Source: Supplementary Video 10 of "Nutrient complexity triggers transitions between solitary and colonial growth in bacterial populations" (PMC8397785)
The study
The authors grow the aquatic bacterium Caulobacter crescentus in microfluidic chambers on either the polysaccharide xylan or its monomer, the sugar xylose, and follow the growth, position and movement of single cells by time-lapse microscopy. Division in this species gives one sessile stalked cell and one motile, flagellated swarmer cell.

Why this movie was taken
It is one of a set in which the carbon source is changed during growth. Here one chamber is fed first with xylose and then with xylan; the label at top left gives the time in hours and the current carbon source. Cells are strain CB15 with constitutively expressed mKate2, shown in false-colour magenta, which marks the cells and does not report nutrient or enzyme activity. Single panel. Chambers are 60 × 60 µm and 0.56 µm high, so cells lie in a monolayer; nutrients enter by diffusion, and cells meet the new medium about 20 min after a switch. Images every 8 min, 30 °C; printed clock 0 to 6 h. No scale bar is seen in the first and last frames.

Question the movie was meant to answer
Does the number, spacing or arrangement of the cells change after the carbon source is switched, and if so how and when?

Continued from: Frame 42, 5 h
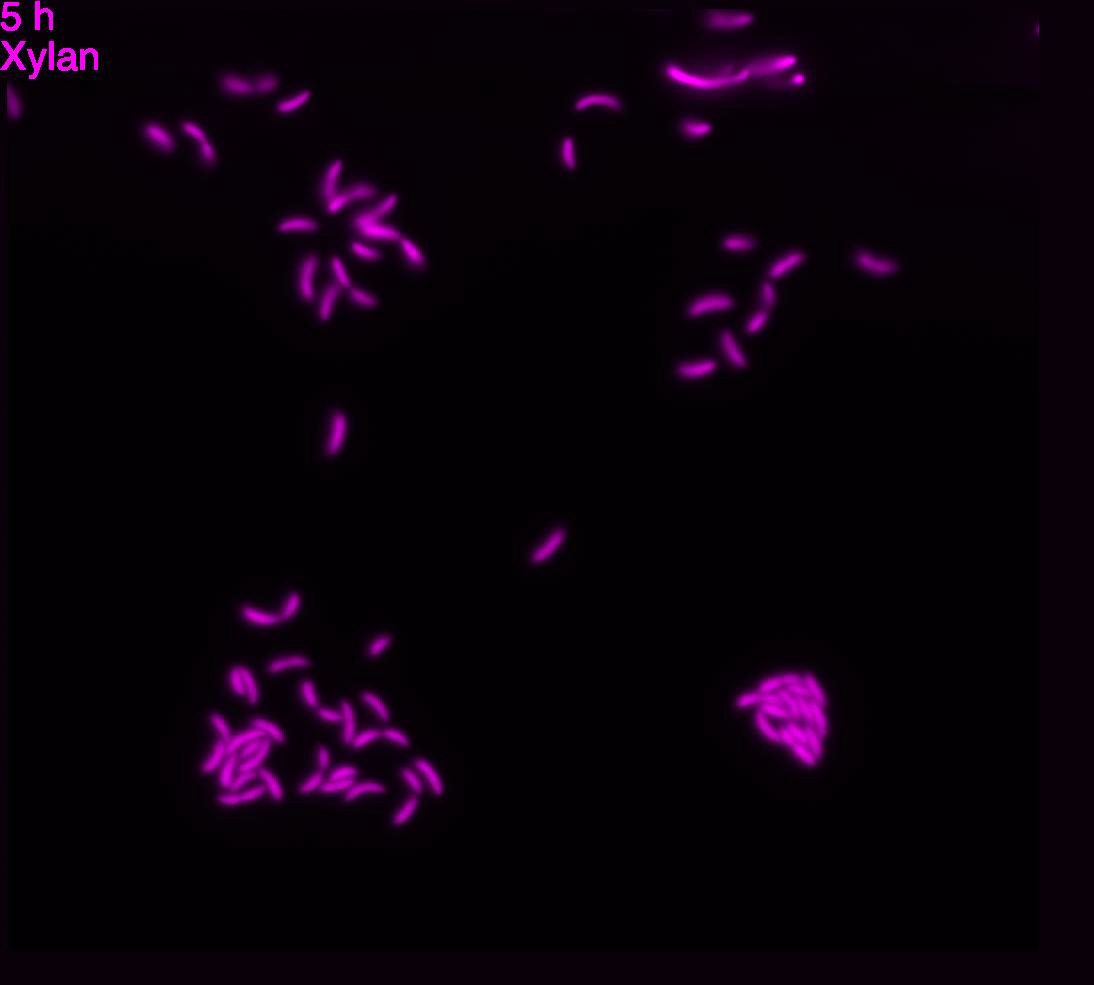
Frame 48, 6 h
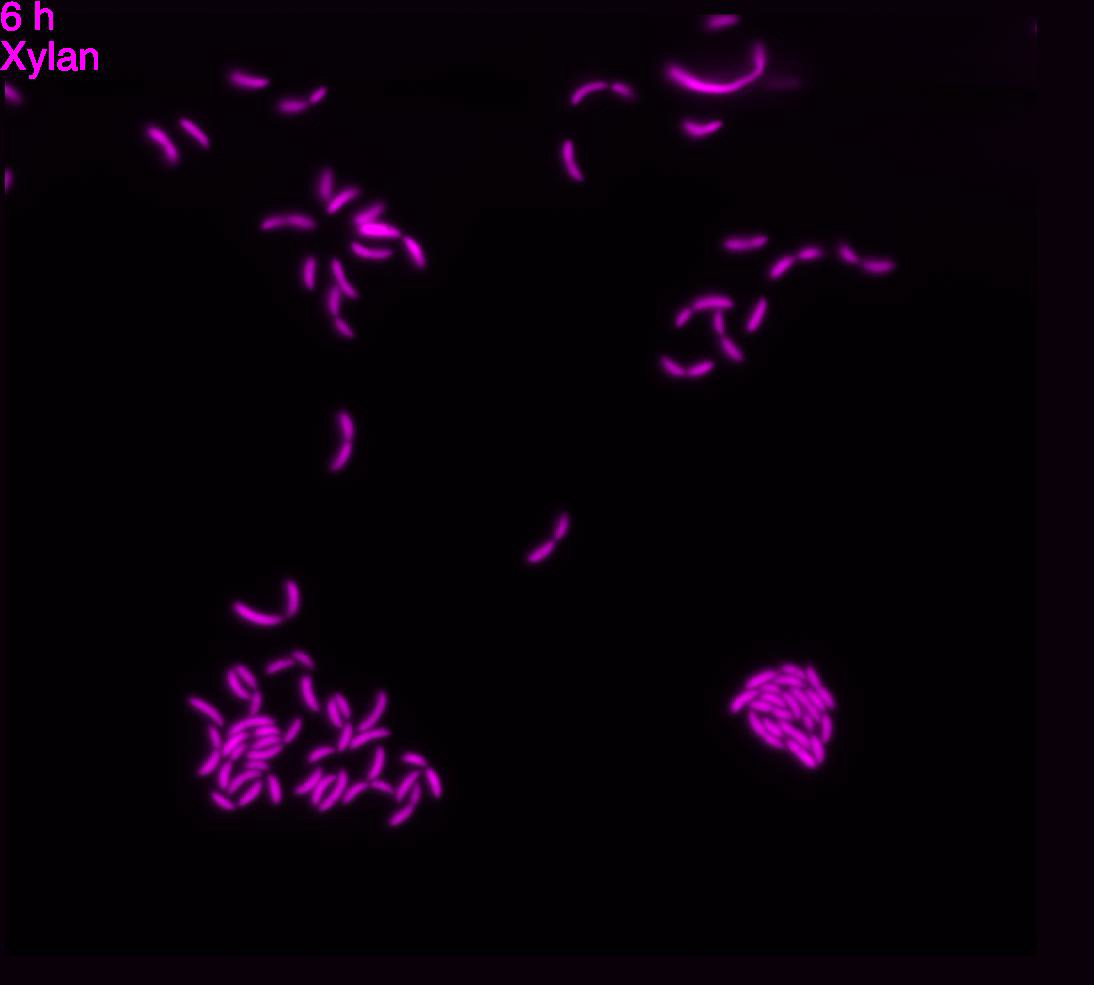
About four hours after the switch, growth on xylan is still shared across the chamber, but lasting accumulation is concentrated in the two lower groups. In the lower-left group, several divisions leave daughters lying beside or across their sisters, filling gaps and adding roughly eight bodies. The lower-right cluster broadens to some twenty-five bodies with no loss seen. The bent pair above the lower-left group also stays joined while its outer half lengthens; it has been pinched for close to two hours, so this is probably slow separation rather than a released daughter choosing to stay.

Sparse cells still export daughters: the pairs near the upper left, the overlong cell and the rosette each lose an outer body. The overlong cell now keeps about 5 µm after shedding, so its divisions are falling behind its growth. The small cell outside the lower-left group pivots, shifts and disappears from its spot, so its attachment was temporary; it may have left or joined the group. The right-hand group's gain is mostly undivided pairs, and the two isolated cells have lengthened and pinched, so poor growth does not explain their sparseness. Reduced swarmer departure where xylan fragments are shared may contribute, but adhesion and crowding remain possible.

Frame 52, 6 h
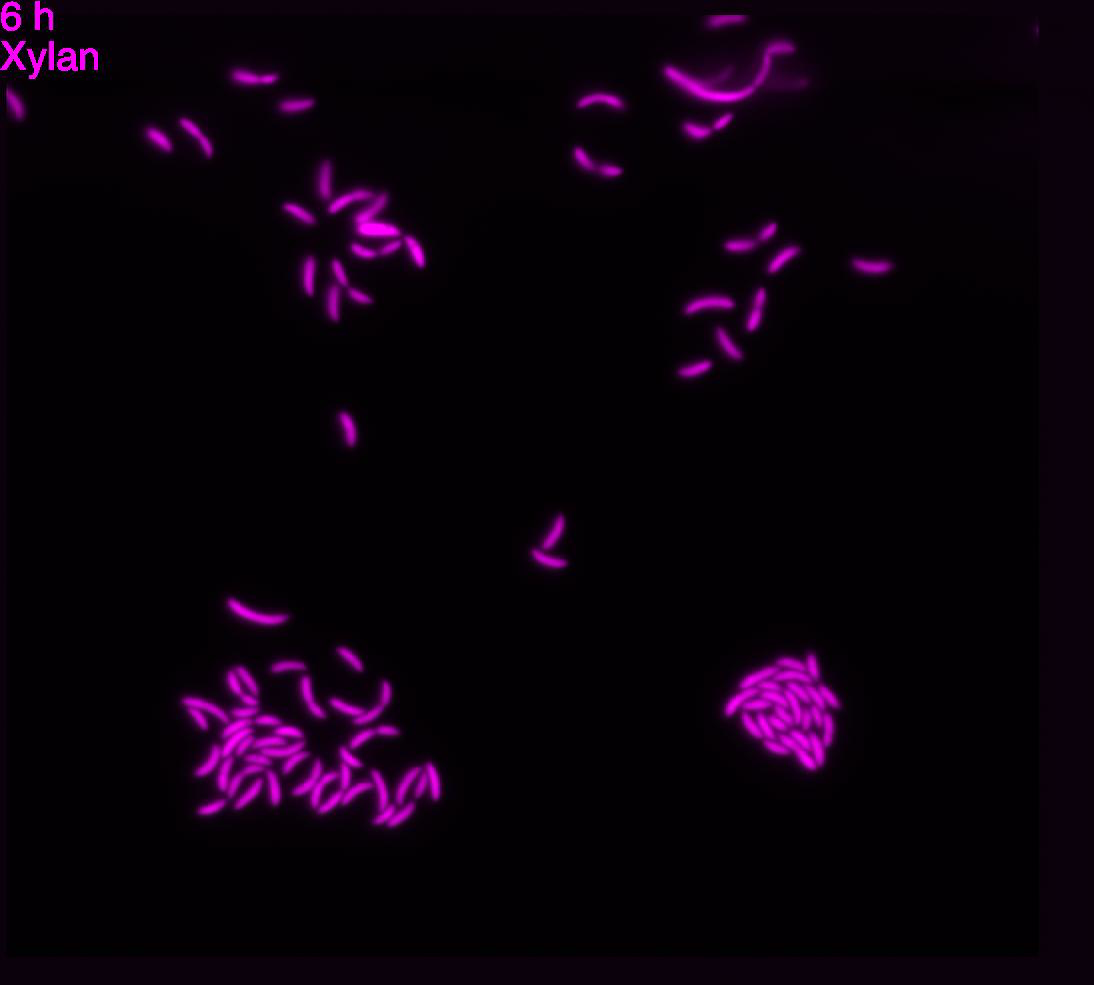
Retention on xylan stays local: daughters remain inside the two lower groups but are still released at their edges and from sparse cells. The bent pair above the lower-left group loses its outer half after about two hours joined, so that daughter separated late and left. Below the rosette, a daughter swings around its mother's pole for some minutes, then leaves. The right-hand group drops from about twelve bodies to nine, as its undivided pairs separate. The rosette's size holds; one arm still carries the outer body it has kept for nearly three hours, now long and bright like its partner.

In the lower-left group, daughters pivot and shift into the gap between its dense side and its chain, adding a few bodies. They stay although open surface lies nearby, so physical trapping alone is a weak explanation there; holdfast adhesion, or shorter swimming where xylan fragments are shared, would fit better, but neither is reported by mKate2. The compact cluster adds cells with no visible loss. The lone central cell loses its partner, but another soon settles at its pole and stays, possibly the same swarmer returning.

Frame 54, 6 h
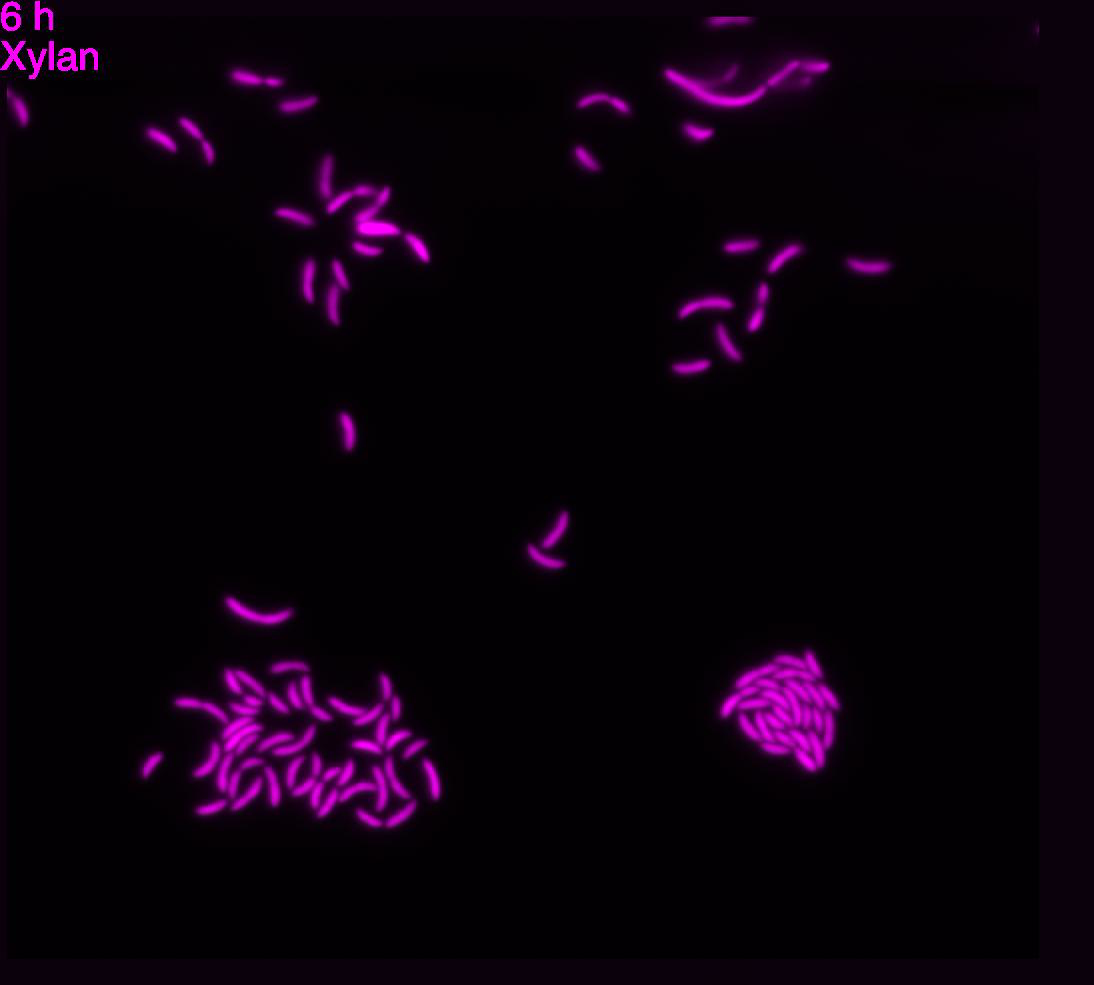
Released daughters are now moving through the lower-left group rather than simply being held beside their mothers. Cells from its dense side and chain change partners and take up places along the gap, so the group becomes more even with little clear net gain. Its edge exchanges cells: the one at its upper fringe leaves, a short cell appears briefly outside the far end, and another then appears beyond the dense side, possibly the daughter that had just swung round and separated there. Retention here probably combines short moves with reattachment, not permanent holding.

Sparse cells keep exporting daughters: the rosette loses two, and the right-hand group and the pairs below the overlong cell also shed outer halves. The overlong cell is now close to 10 µm end to end, with two constrictions and no release. The central cell's partner stays and both lengthen slightly, so its settling has held. The compact cluster keeps its cells tightly packed.

Nearly five hours after the switch, cells have accumulated in two groups while open areas stay sparse. Shared xylan fragments could sustain this, but the same two groups were already doubling about every two to two and a half hours on xylose, so the switch cannot be credited with starting it.

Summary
*Caulobacter* divides into a stalked cell that can stay anchored and a swarmer that can leave, so swarmer departure or resettling sets local density. On xylose (0 to about 2 h), roughly forty bodies divided repeatedly but mostly shed their outer daughters. The rosette kept its inner ring, probably joined by holdfasts, and most surface stayed empty. Two lower groups already behaved differently: their daughters swung alongside a neighbour or moved a short way and stopped. The feed changed to xylan at about 2 h, and growth did not pause: isolated mothers shed a daughter every 80 to 95 min before and after. The lower-left group grew from seven bodies to about twelve by the switch and nearly sixty at the end; the compact cluster went from three to five or six and then to about thirty, with no loss seen. The rosette and right-hand group kept dividing but ended near their starting sizes. A swimmer's track about an hour after the switch, and later departures, show that motile daughters were still made on xylan. Growth was shared; retention was local.

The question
The movie answers partly. Number and arrangement do change: total cell cover rose only about 15% during the two hours on xylose and more than doubled in the five hours after the switch, ending with two dense groups, one loose and one tightly packed, and the rest still sparse. But there is no sharp onset. Both groups grew almost exponentially from the start, doubling about every two to two and a half hours on xylose and about every two hours or slightly less in the first three hours after the switch, so much of the late rise is compounding of retention already under way. Other chambers of the study still make a xylan effect plausible: with xylose throughout, a packed group kept its size for seven hours, and an aggregate built on xylan began to shed cells within about an hour of a change to xylose. This chamber fits xylan permitting or sustaining accumulation; it does not show that xylan started it. Fragments, enzymes and holdfasts are not labelled.

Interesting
First, initial crowding does not predict accumulation: the rosette started larger than either expanding group and did not grow. Both expanding groups lie in the half of the chamber away from the edge with blurred cells, which is probably the feeding side. Fragments might escape less there, or their founders might adhere better; retention on xylose favours the second at least as a start. Replicate chambers with mapped inlets and holdfast staining would test this.

Second, the two groups differ in architecture: one is loose with moving daughters, the other packed side by side, and the difference is visible before xylan. This could reflect different adhesion or swimming by lineage. I am fairly sure of the difference, not its cause; lineage tracking with flagellar and holdfast mutants would help.

Third, the overlong cell changes its division habit. On xylose it fell to little more than 2 µm after shedding one daughter; after the switch it kept about 5 µm at each shedding and ended close to 10 µm with two constrictions. It may be placing its division site far off-centre or separating late. One cell cannot tie this to xylan; labelled FtsZ and MipZ with a DNA stain would test it.

